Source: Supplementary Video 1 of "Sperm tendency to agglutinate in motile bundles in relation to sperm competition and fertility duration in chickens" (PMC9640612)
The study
The authors compare semen from two Egyptian chicken strains, Sharkasi (naked neck) and Dandarawi (normally feathered). They film how the sperm behave in still and in flowing fluid, and relate this to sperm competition and to how long hens stay fertile after insemination.

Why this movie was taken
It is part of the basic description of fresh, diluted Sharkasi semen. It is unstained phase contrast, so the colours report nothing. The text cites this video for Sharkasi semen over time after ejaculation, but the frames show a channel with two side walls, which fits the paper's microfluidic slide, where flow was generated by hydrostatic pressure; whether fluid is flowing here is unsure. The paper gives 200 µm wide by 20 µm high for such a channel. Dilution was probably 1:1. The camera recorded at 30 frames per second; playback speed, magnification and time since ejaculation are not given. There is no scale bar or clock. The end is a video-editor logo card, not data.

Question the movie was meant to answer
How are the sperm arranged in the fluid, how do they move, and does this change during the recording?

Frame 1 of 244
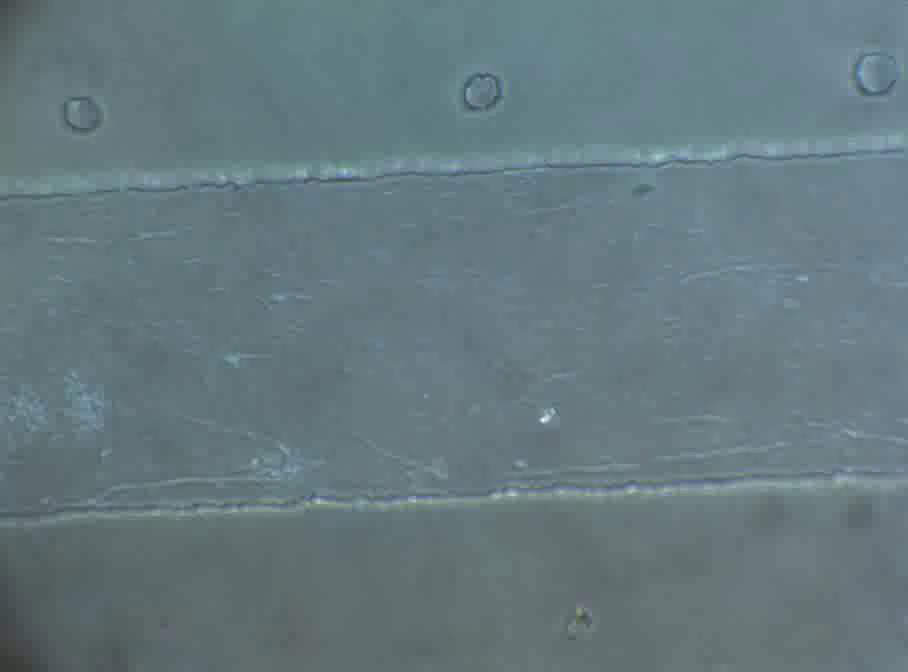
These are rooster sperm in diluted, unstained semen, confined in a shallow channel whose two side walls cross the field. A chicken sperm is a thread roughly 90 µm long: a slender, slightly curved head, a short mitochondrial midpiece, and a long flagellum whose dynein-driven beating propels it. In the hen, sperm must pass the vagina and enter the storage tubules at the uterovaginal junction, where their ability to swim and hold position against fluid is thought to affect how long they stay and which male fertilises. The recording probes whether sperm move singly or in groups, and whether that changes.

At the start, most sperm appear dispersed, as many short streaks lying nearly parallel to the walls. These may be heads, or pieces of whole sperm whose thin tails are lost in strong image compression. Their shared orientation could come from shear in moving fluid, from steering by the walls, or from sperm aligning with crowded neighbours; one still cannot separate these or show who is swimming. Longer threads, several beside the lower wall, fit whole sperm or thin bundles if the channel is 200 µm wide; Sharkasi sperm readily agglutinate into motile thread-like bundles in such channels (PMC9338266). Granular patches, some with trailing threads, lie in the same half of the channel; they may be clumped sperm or other material stuck to the surface.

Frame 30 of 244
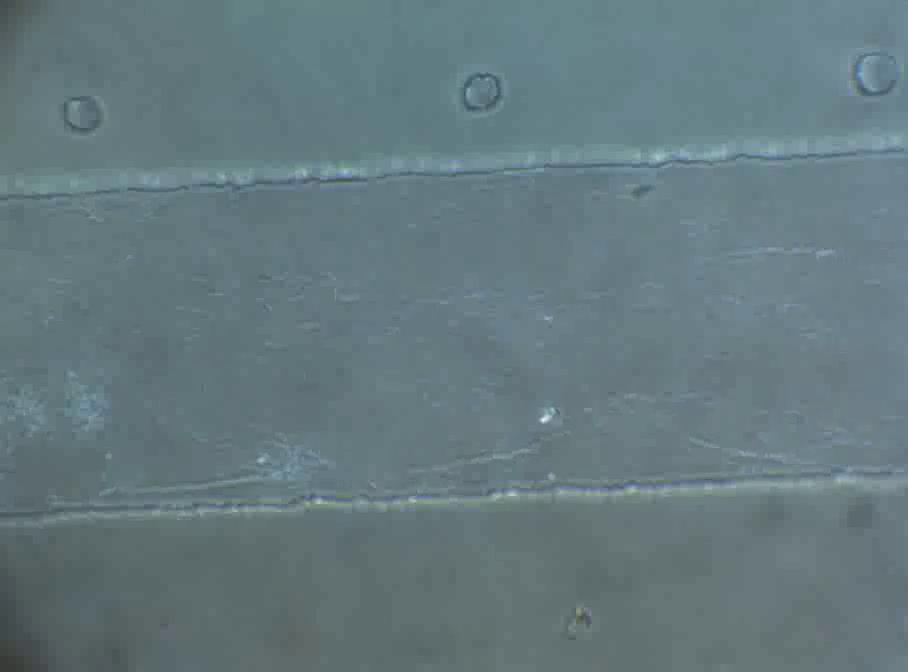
The fluid is now best explained as flowing, carrying dispersed sperm downstream along the channel. Several long threads and a small bright particle shift steadily the same way (leftward), while the granular patches and wall debris stay put, so this is not stage drift. The particle covers roughly 160 µm if the channel is 200 µm wide, or about 160 µm/s if playback is real time. Shared transport makes shear a stronger explanation for the sperm's alignment, although steering by the walls may add to it.

Some threads also tilt and bend as they travel. That could be flagellar beating or passive bending in shear, and drift this strong hides how much each sperm swims.

The clump beside the lower wall keeps a thread pointing downstream, as expected if it is attached and trailing. Just upstream, another thread barely advances for most of the interval. Slow fluid beside the wall would be enough to hold it back; a temporary anchor or swimming against the current would look the same. No new grouping is evident.

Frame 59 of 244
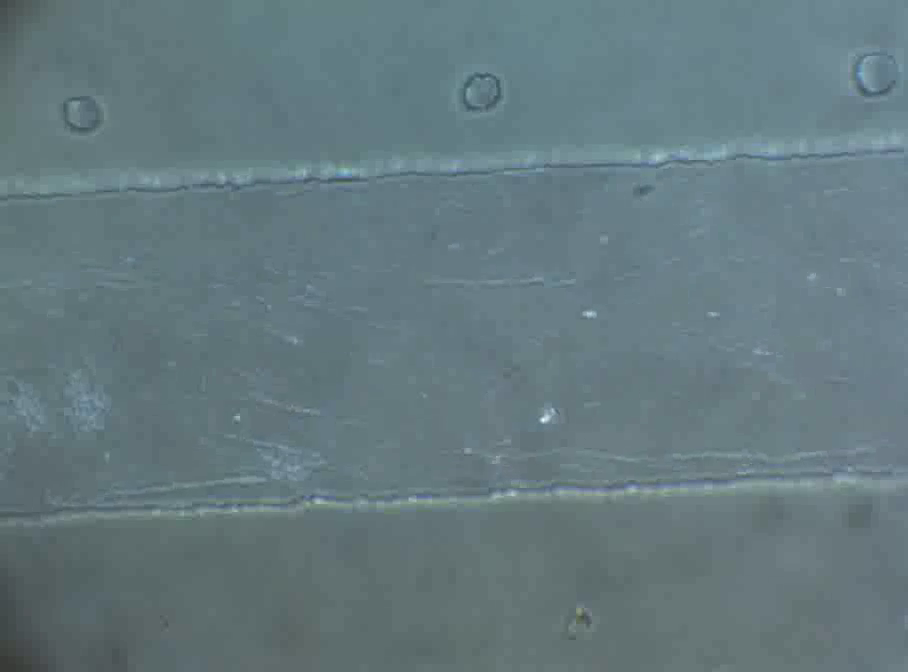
The current still carries sperm and passive particles downstream, and it now delivers longer threads along the lower wall. A bright particle in mid-channel covers about 170 µm in 24 frames, assuming a 200 µm channel (about 220 µm/s if playback is real time). A thread nearby travels roughly four-fifths as fast, so drift accounts for most of its motion.

That thread is about 90 µm long, fitting a single sperm or a thin bundle. It kinks, becomes wavy, then straightens on the way, probably from flagellar bending, though shear could also buckle it.

Beside the lower wall, near-parallel threads slide downstream and form a line of roughly 200 µm or more, too long for one sperm. They may be sperm overlapping end to end, a loose bundle, or strands containing mucus; lasting attachment is not shown.

The slow thread upstream of the clump bows away from the wall, then slips downstream, so it was probably not firmly anchored. The clump itself holds its place.

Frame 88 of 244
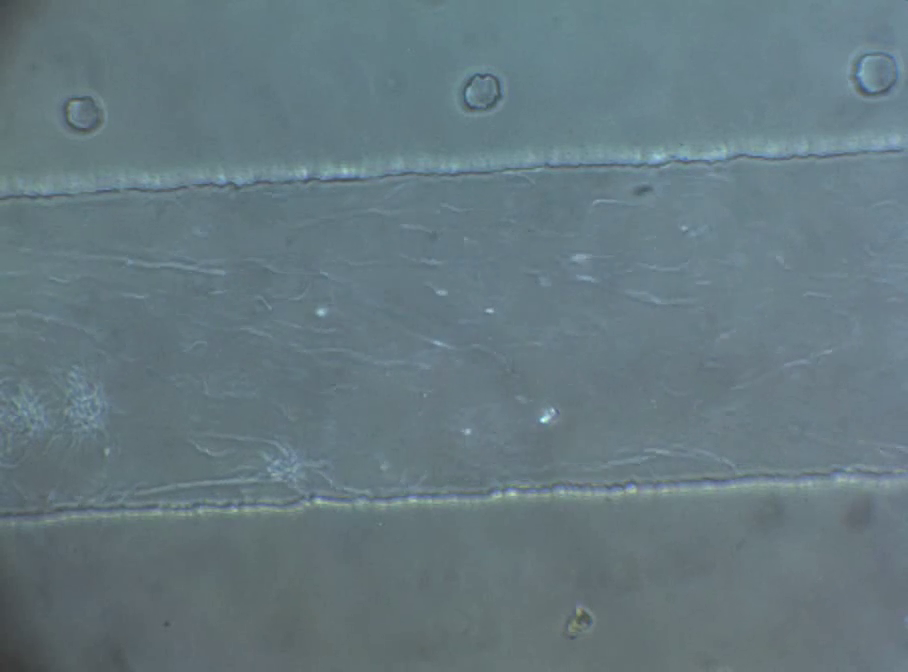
The current still carries many sperm downstream, mostly as separate bent threads rather than one moving mass, but some curved sperm stay where they are as the others pass. Two neighbouring particles cover about 170 and 140 µm in 29 frames if the channel is 200 µm wide. One slows by about half while the other holds its pace, so the whole stream has not slowed; the slowing particle may have moved to a slower depth. Such layering makes swimming hard to read from travel alone.

Hooked and wavy shapes lie at many angles. Several drift, but a few in mid-channel keep one spot while particles go by, as sperm tethered to the glass would. Some change shape within a few frames, suggesting beating flagella, though shear may bend them too. Image compression eases here, so the added threads are not necessarily new arrivals.

The line along the lower wall breaks up as it slides past, leaving arched segments nearer one sperm's length, which favours overlapping sperm or short bundles over one continuous strand. The patches called granular earlier now resolve into tangled filaments, probably adhering sperm. The lower-wall clump stays anchored while several threads trail and curve downstream of it.

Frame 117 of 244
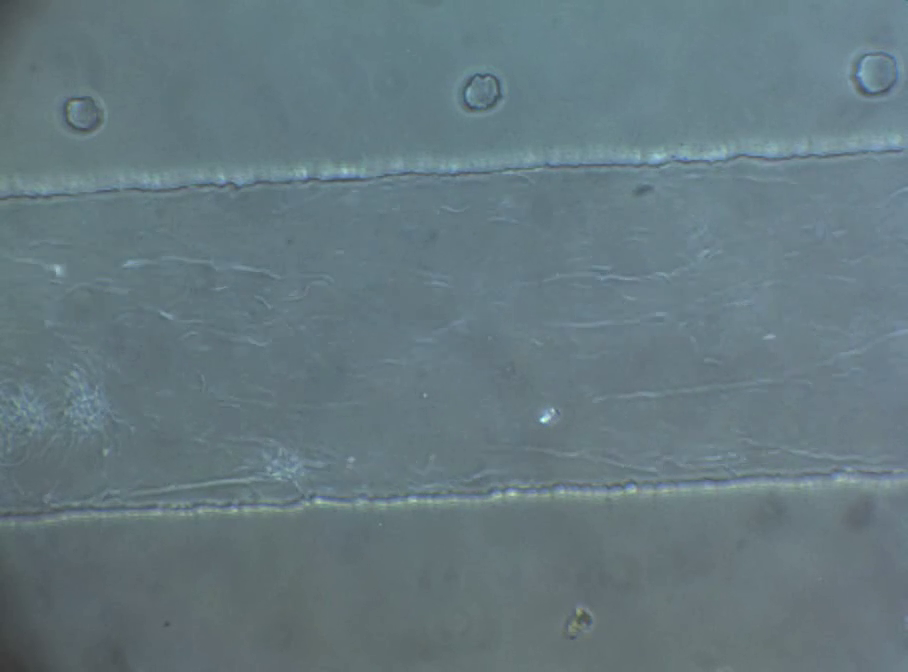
The current still carries most sperm downstream, but several curved ones keep their place in it. A hooked thread in mid-channel and a curved neighbour stay within about a micrometre of the same spots for 29 frames, while a bright particle passing on a similar line covers about 165 µm (200 µm channel assumed). The neighbour changes curvature, fitting a beating flagellum. Holding one spot so exactly favours sperm tethered to a surface; a sperm balancing the current by swimming would be expected to wander more.

Long, nearly straight threads arrive from upstream, one an unbroken line roughly 200 µm long. Its leading end advances about as fast as the particles, so drift explains its travel. At about twice one sperm's length it is probably a loose bundle, like the thread-like bundles this strain is known to form (PMC9338266), although sperm overlapping in line or a mucus strand are not excluded.

The lower-wall clump stays anchored, and the threads trailing on its mid-channel side keep changing outline. A particle slows and stalls just upstream of it, then backs off a few micrometres, so more than a simple obstruction may be at work.

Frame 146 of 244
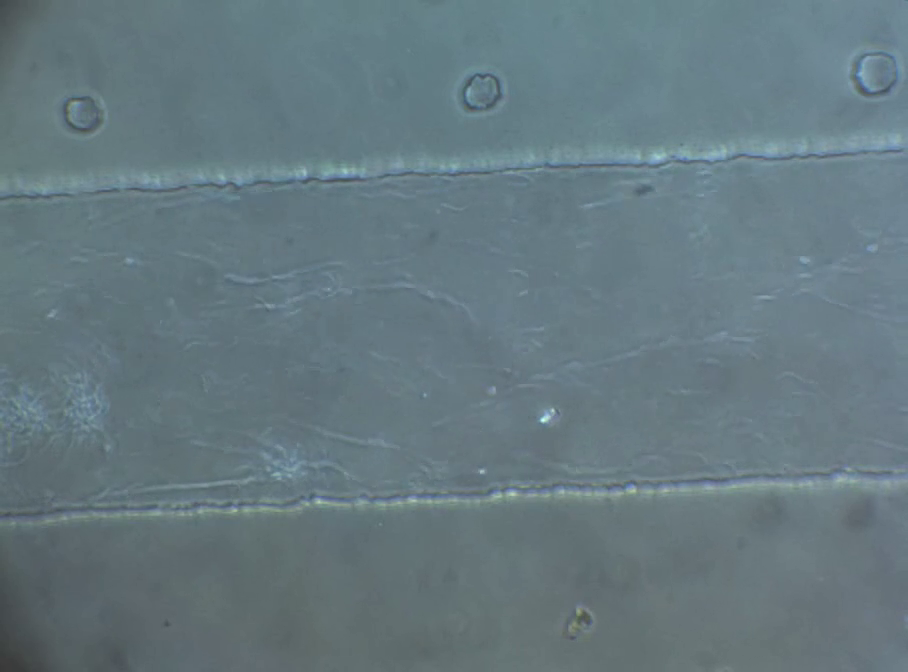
Beside the lower wall, something now travels against the current. The small particle that had stalled at the clump moves about 80 µm upstream in 29 frames, staying close to the wall, while threads around it slide downstream (200 µm channel assumed). It fades for a few frames on the way, but the track resumes on the same line, so it is probably one object. Loose debris should not do this in steady flow; more likely an upstream-swimming sperm tows it, or the spot is part of a sperm, although no beating tail is resolved. In a similar channel, about half of single Sharkasi sperm and most bundles turned against a slower flow (PMC9338266).

Elsewhere the current still carries sperm downstream at mixed speeds. A bright mid-channel particle covers about 175 µm, while the upstream end of the long thread beside its path advances only about 70 µm over the last 24 frames. That thread may have entered slower fluid near a surface, snagged, or contain sperm resisting the current.

Two mid-channel threads keep pace with the fluid while bending, and pass over the hooked sperm, which stay put. The lower-wall clump stays anchored, and a passing thread tilts as if deflected around it. No lasting new group is evident.

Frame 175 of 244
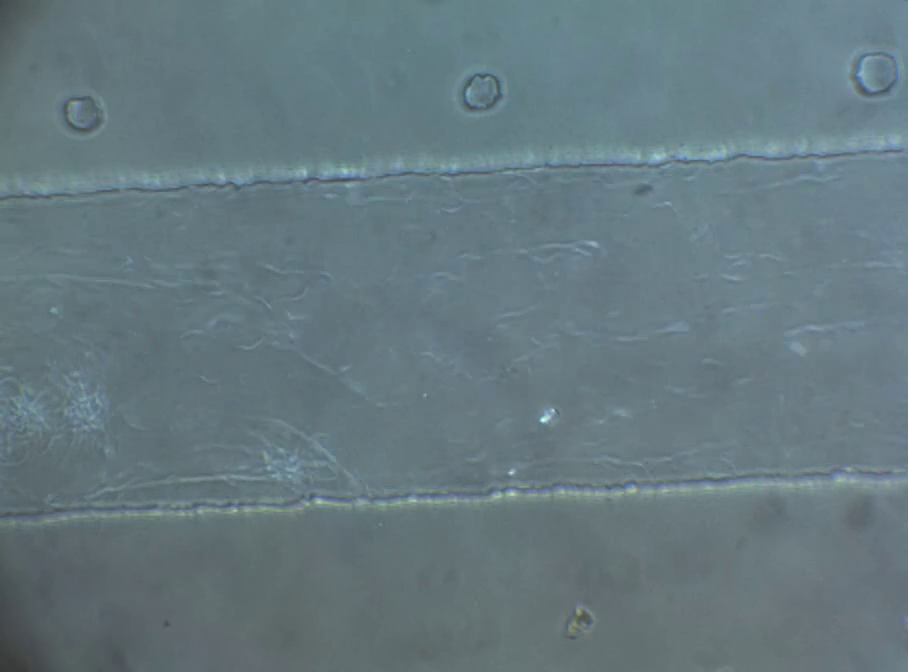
The current still carries long threads downstream, passing over a few curved sperm that keep their place. The overlap noted before has cleared, and the hooked sperm in mid-channel is still on the same spot. Another, nearer the clump, stays put for about 20 frames while its curvature changes. Fixed spots with changing shape fit sperm tethered to the surface and still beating.

The oblique strand crossing them is about 180 µm long and moves as one smooth thread, so it is probably a bundle, or sperm overlapping closely; its upstream end advances about 70 µm in 10 frames (200 µm channel assumed). The long thread that lagged earlier has also moved on, so any snag was temporary.

The small particle beside the lower wall keeps working upstream, gaining about 27 µm by frame 168 despite one brief slip back. It then turns and drifts about 10 µm downstream. Such a gain and retreat would fit a sperm towing it and then turning, weakening or letting go, though the sperm itself is not resolved. Beside the clump, a thread arches over the clump and slides more slowly than mid-channel fluid, as expected with drag from wall and clump. No lasting free group forms.

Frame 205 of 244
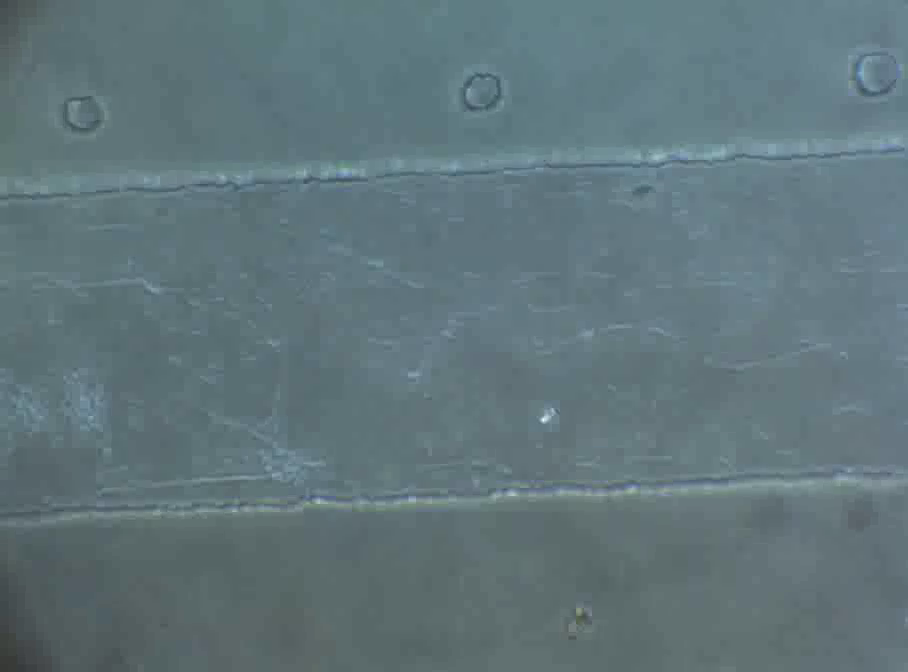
The current still carries sperm downstream, but one long strand slows in mid-channel and swings onto threads projecting from the anchored clump. Over successive five-frame steps its upstream end advances roughly 35, 20 and 10 µm (200 µm channel assumed), while a bright spot farther upstream still travels about 35 µm in five frames, so the whole stream has not slowed. The strand bows, its upstream part turns across the channel, and in the last few live frames its end meets a straight thread, about 90 µm long, that trails from the clump. This is probably capture of a passing strand by the clump, although overlap at different depths could look the same and too few frames follow to show that it holds. The thread that had arched over the clump also comes to lie against it.

Curved sperm in mid-channel keep the same spots while changing shape, again as tethered, beating sperm would. The particle beside the lower wall drifts about 20 µm farther downstream, so whatever moved it upstream no longer does.

The last dozen frames repeat one heavily compressed image, so their stillness does not show that flow or beating stopped.

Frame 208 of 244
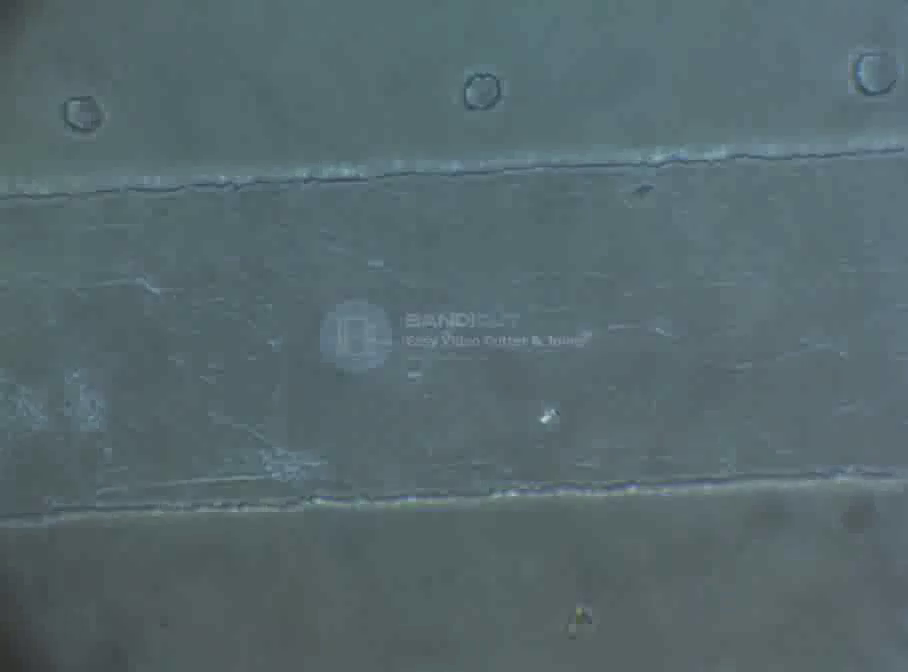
The sperm show no new behaviour here: the recording has ended on a held image that fades into the editor's logo card. Every thread, the anchored clump and the passive particles keep their positions, and particles that the current had been carrying cannot all have stopped together. The fainter threads reflect the fade, not sperm leaving or dying.

The last real evidence therefore stands. Sperm travelled mostly as separate threads and longer probable bundles, carried by the flow, while a few curved ones stayed on fixed spots and changed shape, as tethered, beating sperm would. One particle beside the lower wall went upstream for a time, probably moved by a swimming sperm. The clump near the lower wall persisted, and no new free-moving group was seen to form. Whether the long strand that reached the clump's threads was held there stays open, because the footage stops before it could pull free or stay. Nothing shown establishes a change in sperm motility during this short recording.

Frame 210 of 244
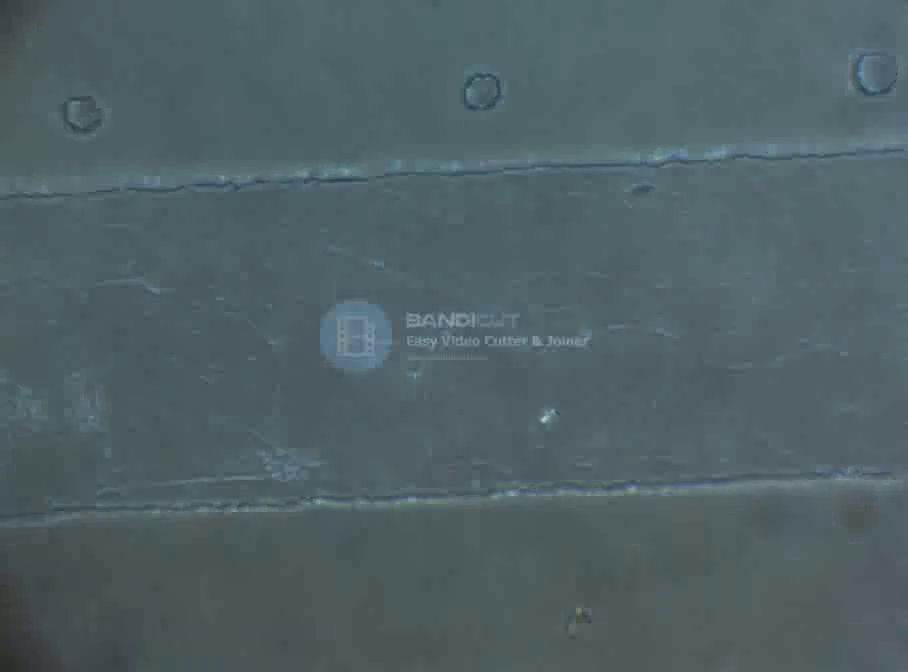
The sperm give no new evidence here, because the held last image is still fading into the editor's logo. The anchored clump, the thread trailing downstream of it along the lower wall and the curved sperm in mid-channel all keep their places, but these were attached anyway. The telling object is a small mid-channel particle that had been drifting steadily in the live footage and now does not move; its stillness reflects the frozen image rather than an arrested current or sperm that stopped beating.

Some fine threads look shorter or sharper than before, but they do so in place as the fade is re-encoded, so these changes should not be read as flagellar bending or sperm detaching. The faint line reaching the clump is equally unreliable now, and whether a strand was held there remains unresolved. The conclusions about transport, position-holding and grouping stand unchanged.

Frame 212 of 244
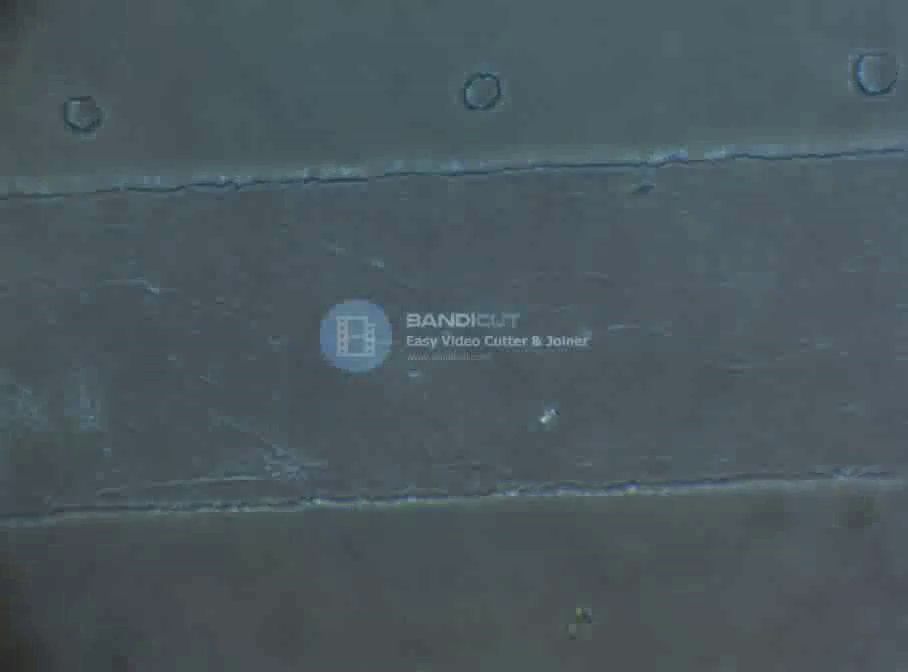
The sperm show nothing new here, because the frozen last image is still dissolving into the editor's logo. The anchored clump, the thread along the lower wall and the brightest particle hold their places, but they were stuck throughout the recording, so their stillness says nothing about flow or flagellar beating.

The oblique line running into the clump looks longer and more continuous than it did two frames ago, while threads elsewhere in the channel fade. In the live footage this line was a thread already trailing from the clump, and its apparent growth happens in place as the dissolving image is re-compressed, so it shows neither a strand being caught nor sperm being lost. Whether the clump held the long strand therefore remains open, and the earlier conclusions on drift and position-holding are unchanged.

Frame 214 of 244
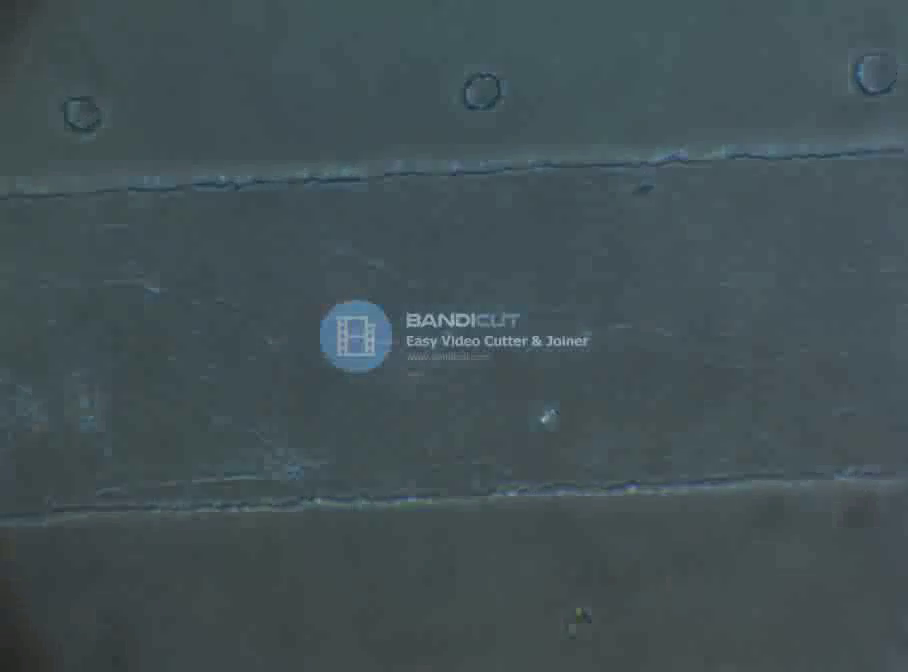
The sperm add no new evidence, because the held last image is still fading into the editor's logo. The anchored clump, the thread along the lower wall and the stuck bright particle stay exactly where they were, so their stillness does not show that flow or flagellar beating stopped.

The oblique line running into the clump, which had looked longer two frames ago, now shortens and breaks up in place, while other fine threads also dim. A trailing thread pulling free would be expected to slide downstream or swing, and this one does neither, so the loss fits fading and re-compression rather than release. That supports treating its earlier lengthening as unreliable too. It was the clump's own trailing thread in the live footage, so it cannot tell whether the long strand was held, and the conclusions from the live footage are unchanged.

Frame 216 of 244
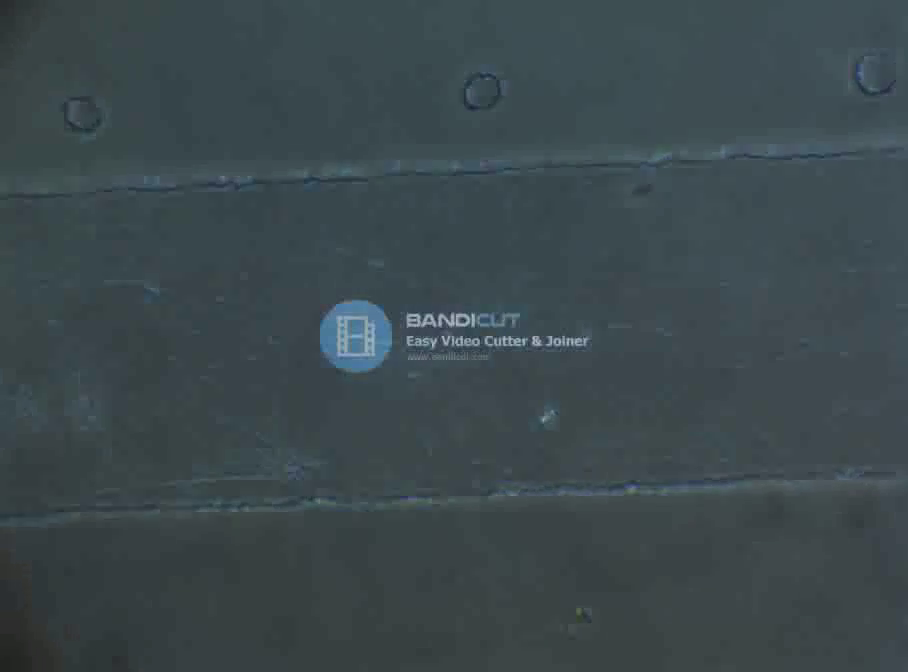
The sperm did nothing new that can be read here, because the frozen last image is still fading into the editor's logo. The anchored clump, the thread beside the lower wall and the stuck bright particle keep their places, so neither the current nor flagellar beating can be judged from this interval.

The curved sperm in mid-channel and the adhering patches farther downstream only grow fainter where they lie, as do the channel walls, which cannot have changed biologically. That shared dimming argues against sperm detaching or losing their shape. The short oblique line at the clump is the remnant of its own trailing thread and is still faintly present, but it says nothing about the long strand that reached it. The conclusions from the live footage stand.

